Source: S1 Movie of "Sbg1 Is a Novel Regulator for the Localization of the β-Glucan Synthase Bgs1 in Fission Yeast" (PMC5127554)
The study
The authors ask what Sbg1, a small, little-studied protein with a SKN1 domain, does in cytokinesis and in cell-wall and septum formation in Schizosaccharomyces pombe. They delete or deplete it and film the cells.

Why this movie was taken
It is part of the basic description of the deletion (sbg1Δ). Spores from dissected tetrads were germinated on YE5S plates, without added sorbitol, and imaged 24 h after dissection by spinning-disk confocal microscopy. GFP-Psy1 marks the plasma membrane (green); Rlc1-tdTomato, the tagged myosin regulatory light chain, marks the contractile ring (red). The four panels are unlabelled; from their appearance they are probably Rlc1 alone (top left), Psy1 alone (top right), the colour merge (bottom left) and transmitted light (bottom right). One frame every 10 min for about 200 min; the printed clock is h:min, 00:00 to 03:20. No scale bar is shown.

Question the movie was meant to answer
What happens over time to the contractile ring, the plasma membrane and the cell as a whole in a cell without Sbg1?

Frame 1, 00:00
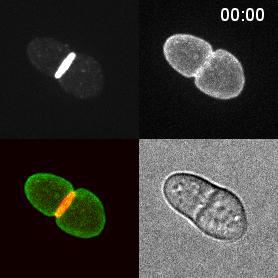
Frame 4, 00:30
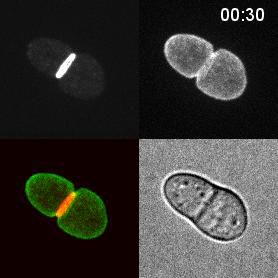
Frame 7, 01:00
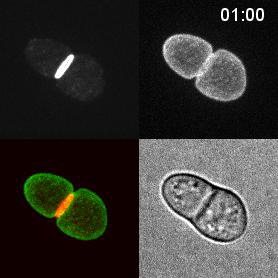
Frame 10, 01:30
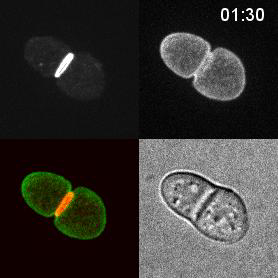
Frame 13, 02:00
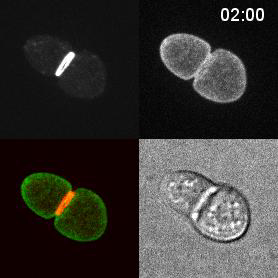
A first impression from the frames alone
The neck acts as a stiff girdle while both flanks swell, and the wall later fails at that boundary. Seen: both halves widen steadily while the Rlc1 ring and membrane neck do not widen, so the waist in transmitted light deepens. The later wall gap lies on the larger half's flank just beyond the septum. Inference: the septum annulus and ring form a non-yielding band, and strain concentrates where yielding side wall joins it. The stalled division itself would then create the site of lysis, rather than lysis coming only from a generally weak wall. The notes describe the gap and the fixed neck separately but do not link them this way.

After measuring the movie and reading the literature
Waist widens least before swollen cell bursts
In one fission yeast cell lacking Sbg1, both halves swelled more than the waist where division had stalled, and the wall later opened in the flank of the larger half a micrometre or so from the division wall; whether the stalled division decides where such cells burst is untested.

The claim's key test, mapping where many cells breach and comparing septating with non-septating cells, cannot be run here. Only 1 filmed cell lyses. Of 2 cells with a visible breach, 1 opened off the septum and 1 beside it, so boundary failure is neither shown nor excluded.

What is seen in S1: up to lysis the membrane outline widens 13% in the larger half and 10% in the smaller, while the membrane neck stays about 36 px and the ring shortens slowly. The outer wall at the neck is not fixed: it widens 6.7% over 140 min against 13-16% for the flanks. 'Does not widen' therefore holds for the membrane, not the wall.

Other cells give mixed support. In S3 the larger half grows from 42 to 63 px with the neck at 36 to 34 px, but the smaller half stays at 42-43.5 px. S2, on sorbitol, looks the same by eye: the larger half goes from about 43 to 57 px while the neck and smaller half hold. S6 goes against: between frames 1 and 16-21 the neck widens 9-15%, the flanks 6-9%. So both halves outgrow the neck in 1 of 4 cells, and one half does in 3 of 4.

Lysis gives a crude mechanical test in that one cell. The smaller half narrows 18-25% at matched positions, the wall at and beside the septum 8-10%, and the waist nearly vanishes. Debris disturbed some post-lysis readings, which gave larger widths; I discarded these. Published work reports up to about 30% elastic strain in wild-type wall and models the septum as undeformed until separation, so a bracing septum is expected.

The gap runs from about 8-10 to 22 px beyond the septum, with a wall stub left on the septum, overlapping the widest plane. It is the gap after opening; the start of the tear was missed between frames. In S2A one cell opened beside its septum at an outgrowth, and another lysed around a bulb with no clear septum.

The paper reports arrest with septa, lysis during cytokinesis and swelling, and Fig 1A appears to show this cell, unmeasured. Medial lysis in glucan-synthase mutants is known.

Verdict: a waist that widens least is real in this cell; septum bracing is a reasonable inference; that stalled division sets the lysis site is untested.

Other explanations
(1) The boundary fails through strain concentration (reader's claim). For: S2A left cell opened next to the septum, at an outgrowth, 1 of 2; a tear in S1 could have begun near the septum and widened. Against: wall stub in S1; S3 kept a far larger flank-neck mismatch for 10 h without lysis, 1 cell. Likelihood 0.25. 
(2) Local wall weakness or misplaced growth beside the septum, without a girdle. For: outgrowths beside the constriction in S6 and S2A. Against: nothing measured; wall composition untested. Likelihood 0.35 as the main cause. 
(3) Generally weak wall, septum irrelevant. For: the other S2A cell lyses around its bulb with no clear septum visible; S6 shows no differential neck. Against: depletion cells have about 2-fold thicker walls, though thickness is not strength. Likelihood 0.3. 
(4) Ring tension holds the neck. For: ring present throughout S1. Against: septum plane recoils little after the ring has buckled; in S4 Fig A the waist is still drawn after the rings have moved off it (by eye). Likelihood 0.1. 
(5) No brace: the swelling is simply growth off the septum. For: S2 and S3 smaller halves stay as constant as the neck. Against: unequal recoil in S1. Likelihood 0.2. 
These overlap and need not sum to one.

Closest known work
Nearest opened: PMC4618311 (passages): wild-type wall carries elastic strain up to about 30%, circumferential about twice meridional; its model treats the septum as undeformed until separation. Same: stretched side wall, unstretched septum. Left as new: only that one sbg1 deletion cell shows this unequal recoil on lysis, with an off-rim gap. 
PMC5127554 (source, opened): same cell and lysis, no mechanics or breach position. 
PMC5066963 (opened, passages): sbg1 deletion cells rounded and swollen; no breach site found. 
PMC8706178 (opened, passages): lysis at poles and mainly the medial region at septum degradation on Bgs4 loss; here the gap is off the rim before separation. 
PMC12574955 (opened, passages): lysis at daughter separation from secondary septum defects. 
PMC4489101 (opened, passages): Bgs1/Pxl1 ring anchoring; no lysis mapping. 
PMC3812973: could not be opened. PMC11326927, PMC10002279, PMC3892166: listings only.

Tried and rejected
Halo width in transmitted light (focus-dependent). Psy1 widths after lysis (membrane off the wall, debris in mask). Septum-plane darkest pixel after lysis (45 px; debris). Polar contrast in frame 20 (other focus). Fixed-position recoil of the smaller half (-28%), replaced by matched positions. Recoil of the larger half (torn, not measurable). Automatic S2 outlines (segmentation failed), replaced by reading straightened frames by eye. S6 transmitted-light outlines after frame 16 (bud enters the mask). S3 frames 61-62 (neck finder failed).

